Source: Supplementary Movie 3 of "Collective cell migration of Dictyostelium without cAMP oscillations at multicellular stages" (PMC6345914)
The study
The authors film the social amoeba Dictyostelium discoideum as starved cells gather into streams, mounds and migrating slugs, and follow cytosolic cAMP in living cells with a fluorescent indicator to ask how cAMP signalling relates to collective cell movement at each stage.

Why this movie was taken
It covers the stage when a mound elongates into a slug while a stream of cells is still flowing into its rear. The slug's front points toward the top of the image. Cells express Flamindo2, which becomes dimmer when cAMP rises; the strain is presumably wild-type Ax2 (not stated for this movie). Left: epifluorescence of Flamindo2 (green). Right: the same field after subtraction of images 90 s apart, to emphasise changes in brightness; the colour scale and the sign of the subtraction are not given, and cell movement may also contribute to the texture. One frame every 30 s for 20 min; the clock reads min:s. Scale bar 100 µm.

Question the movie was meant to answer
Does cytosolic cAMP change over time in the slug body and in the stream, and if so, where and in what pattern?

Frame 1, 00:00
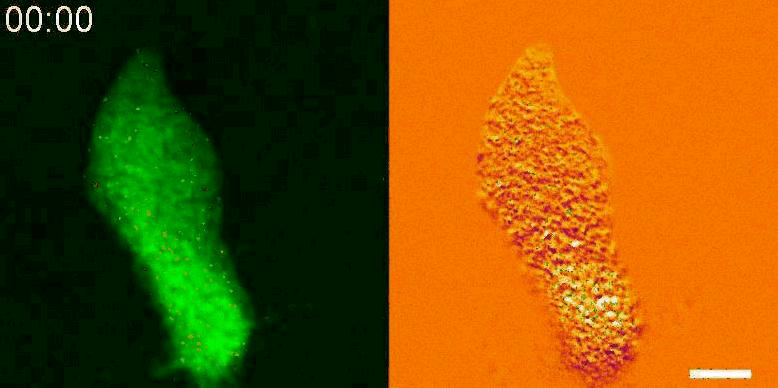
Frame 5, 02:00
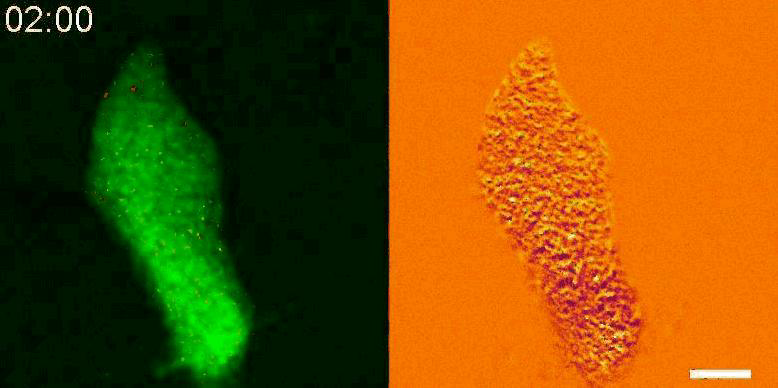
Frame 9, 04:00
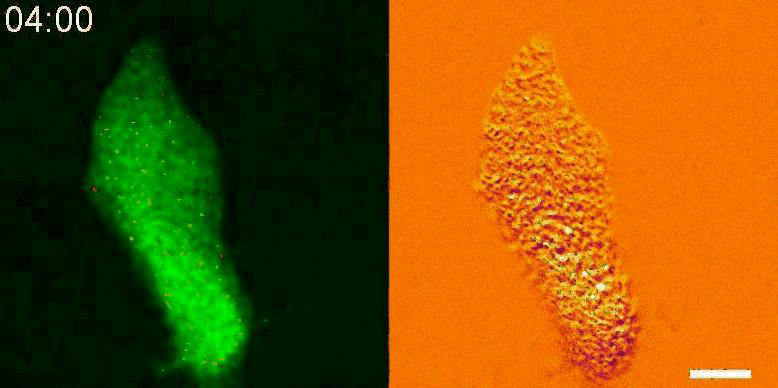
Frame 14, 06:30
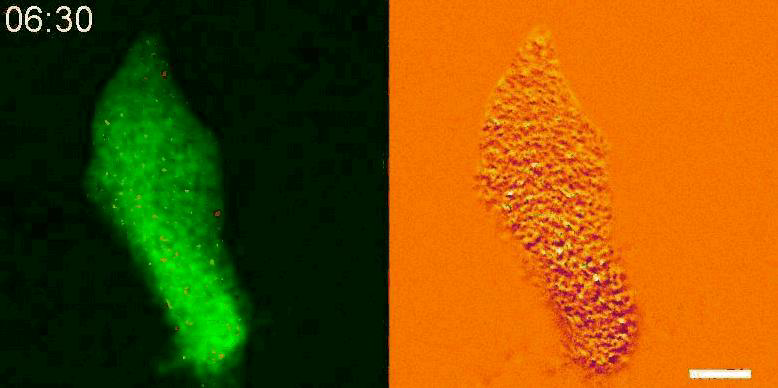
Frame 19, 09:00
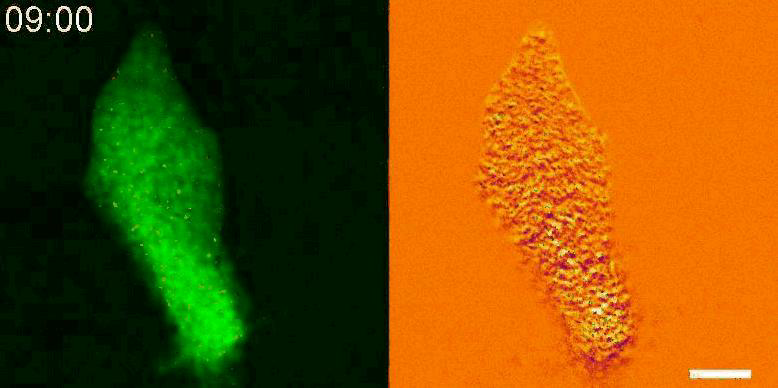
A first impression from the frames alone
The wave weakens in cells that have not yet entered the slug. Seen: mid-stream Flamindo2 swings fall from about 7-9% in the first two rises to about 3% in the third (10:00-11:30), with a recovery of only about 1.5% by 14:00. Stream cells move forward at only 4-5 µm per minute, about 50-60 µm in 12 min, which is less than the distance from mid-stream to the junction. The cells at mid-stream in the third cycle were therefore farther back in the stream earlier, where strong waves passed, and they have not crossed into the body. Inference: entry into the slug cannot by itself switch these cells off. Either the whole stream changes with time, or the signal arriving from its front end weakens. The notes suggested that cells relay less as they join the slug, and this timing argues against that as the only cause. The loss of waves during slug formation is probably the study's own result; the timing relative to cell position is the added point.

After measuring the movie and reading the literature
Cell signal waves fade before reaching the slug
In one filmed stream of amoebae feeding a forming slug, the travelling cAMP pulses shrank over three cycles while the cells were still outside the slug, most strongly in the cells closest to it.

When a Dictyostelium mound lengthens into a slug its cells stop showing cAMP waves, but here the stream feeding its rear still carries them. The cause of what follows is untested: there is no local cAMP pulse, cell marker or single-cell trace.

The first reader noticed that the stream's waves also fade, in cells that have not reached the body. That is in the pixels. At mid-stream, Flamindo2 falls by 9%, 8.5% and then 3% in successive cAMP rises, recovering 1.4% after the third. Cells move at 2-5 µm/min. Of nine overlapping parcels followed at those speeds in this one stream, nine shrink from wave 1 to wave 3 in the authors' subtraction panel, and eight are still behind the junction at 10 min. The six that stay behind for 20 min shrink 1.4-3.4 fold. Crossing the junction, as drawn by shape, is therefore not needed.

The first reader's alternatives were a change of the whole stream with time or a weaker incoming signal. The fade is graded: wave 3 keeps 21% of wave 1 in the foremost parcel and 54-73% toward the rear. Raw brightness, which also carries a slow decline, does not show this gradient cleanly. The waves travel rearward, yet wave 3 is larger at the rear, which suggests that rear cells still respond well. Small patches fade without more incoherence.

One other opened movie can test the order, and agrees. In Movie 9, a stream attached to a mound, amplitude from 72-96 to 96-120 min holds in the outer stream, falls to 0.6-0.8 near the mound and to 0.4-0.5 inside it. Earlier, the same stream pulses at 20-30% up to the mound. Against a lasting change in the cells, its outer stream still oscillates at 11-14% at 192-216 min, when the mound is almost silent, and the mound's phase lead is lost at 120-144 min. A failing front signal is a serious rival (about 30%).

The source paper says the stream shows waves and that oscillations weaken with slug formation. Fig. 1e ends at 10.5 min with two waves marked, and Fig. 6b plots the mound only. It is the nearest known work; fading in the stream before entry, and its order, are what is left as new.

Seen: fading before entry (one movie) and front-to-rear order (two specimens). Inferred: loss of competence spreading backward (about 50%). Deciding test: a local cAMP pulse to faded front-stream and unfaded rear-stream cells.

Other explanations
1. The signal from the front weakens (about 30%), alone or jointly. For: waves run front to rear and the front fades first in both movies; Movie 9's stream goes on oscillating after the mound is quiet and a gap has opened. In Movie 9 the mound's clear phase lead is lost at 120-144 min, as a failing source would give. Against: wave 3 grows rearward; weaker if cells oscillate on their own and the wave is only a phase pattern.
2. Cells switch off on crossing the junction (about 7%). Against: 6 parcels that stay behind it shrink 1.4-3.4 fold by wave 3. Caveat: the junction is drawn by shape; the 'stream' may already be slug tail.
3. The whole stream changes alike in time (about 7%). For: raw cycle-3 falls at fixed 500-580 µm are all 3-4%. Against: the gradient and Movie 9.
4. Desynchronised cells (about 4%). Against: incoherent variance does not rise. Single cells and depth are not resolved.
5. Optics: bleaching, thinning, defocus (about 2%). Against: steady background and body; order repeats in confocal. Tail retraction spoils brightness beyond about 610 µm.

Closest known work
PMC6345914 (source, opened), the nearest: same loss of cAMP oscillation at slug formation, gradual, developmentally regulated, and synchronous among cells in a mound. Left as new: damping in the attached stream before entry (one movie) and its front-to-rear order (two specimens).
PMC6478855 (opened, passages and part of Results and Discussion): FRET waves in streams, mounds and slugs, running back from the tip, lower in older slugs. Differs: waves persist in slugs; the passages read describe no fading along a stream feeding a slug.
PMC9300675 (opened, passages): calcium waves stop when the late mound elongates. Same stage; no stream gradient in the passages read.
Six searches found no other; coverage is open-access titles and abstracts.

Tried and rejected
The last 30 µm of tail in raw brightness (edge retracts). Cycle-4 swings (body up to 12 units). Raw-brightness moving-parcel swings, which mix trend and wave and do not give the clean gradient. Windowed p2p estimates agree in direction but mix trend with wave. Movie 9 flow is resolved only to whole pixels (0-1 px, about 1.8 µm, per min in most of the stream, to 2 px later or at the outer end), so no parcels were followed there. Movie 9 delays at 200-224 min are unreliable in the mound (amplitude near 1-2%). Movie 4 amplitudes at 1-min sampling of a 2.5-min rhythm are unreliable. Desynchronisation tested with patches, not supported. An earlier draft gave a 3-7 fold fall for parcels outside the slug; that used wave 4, and the figure by wave 3 is 1.4-3.4.

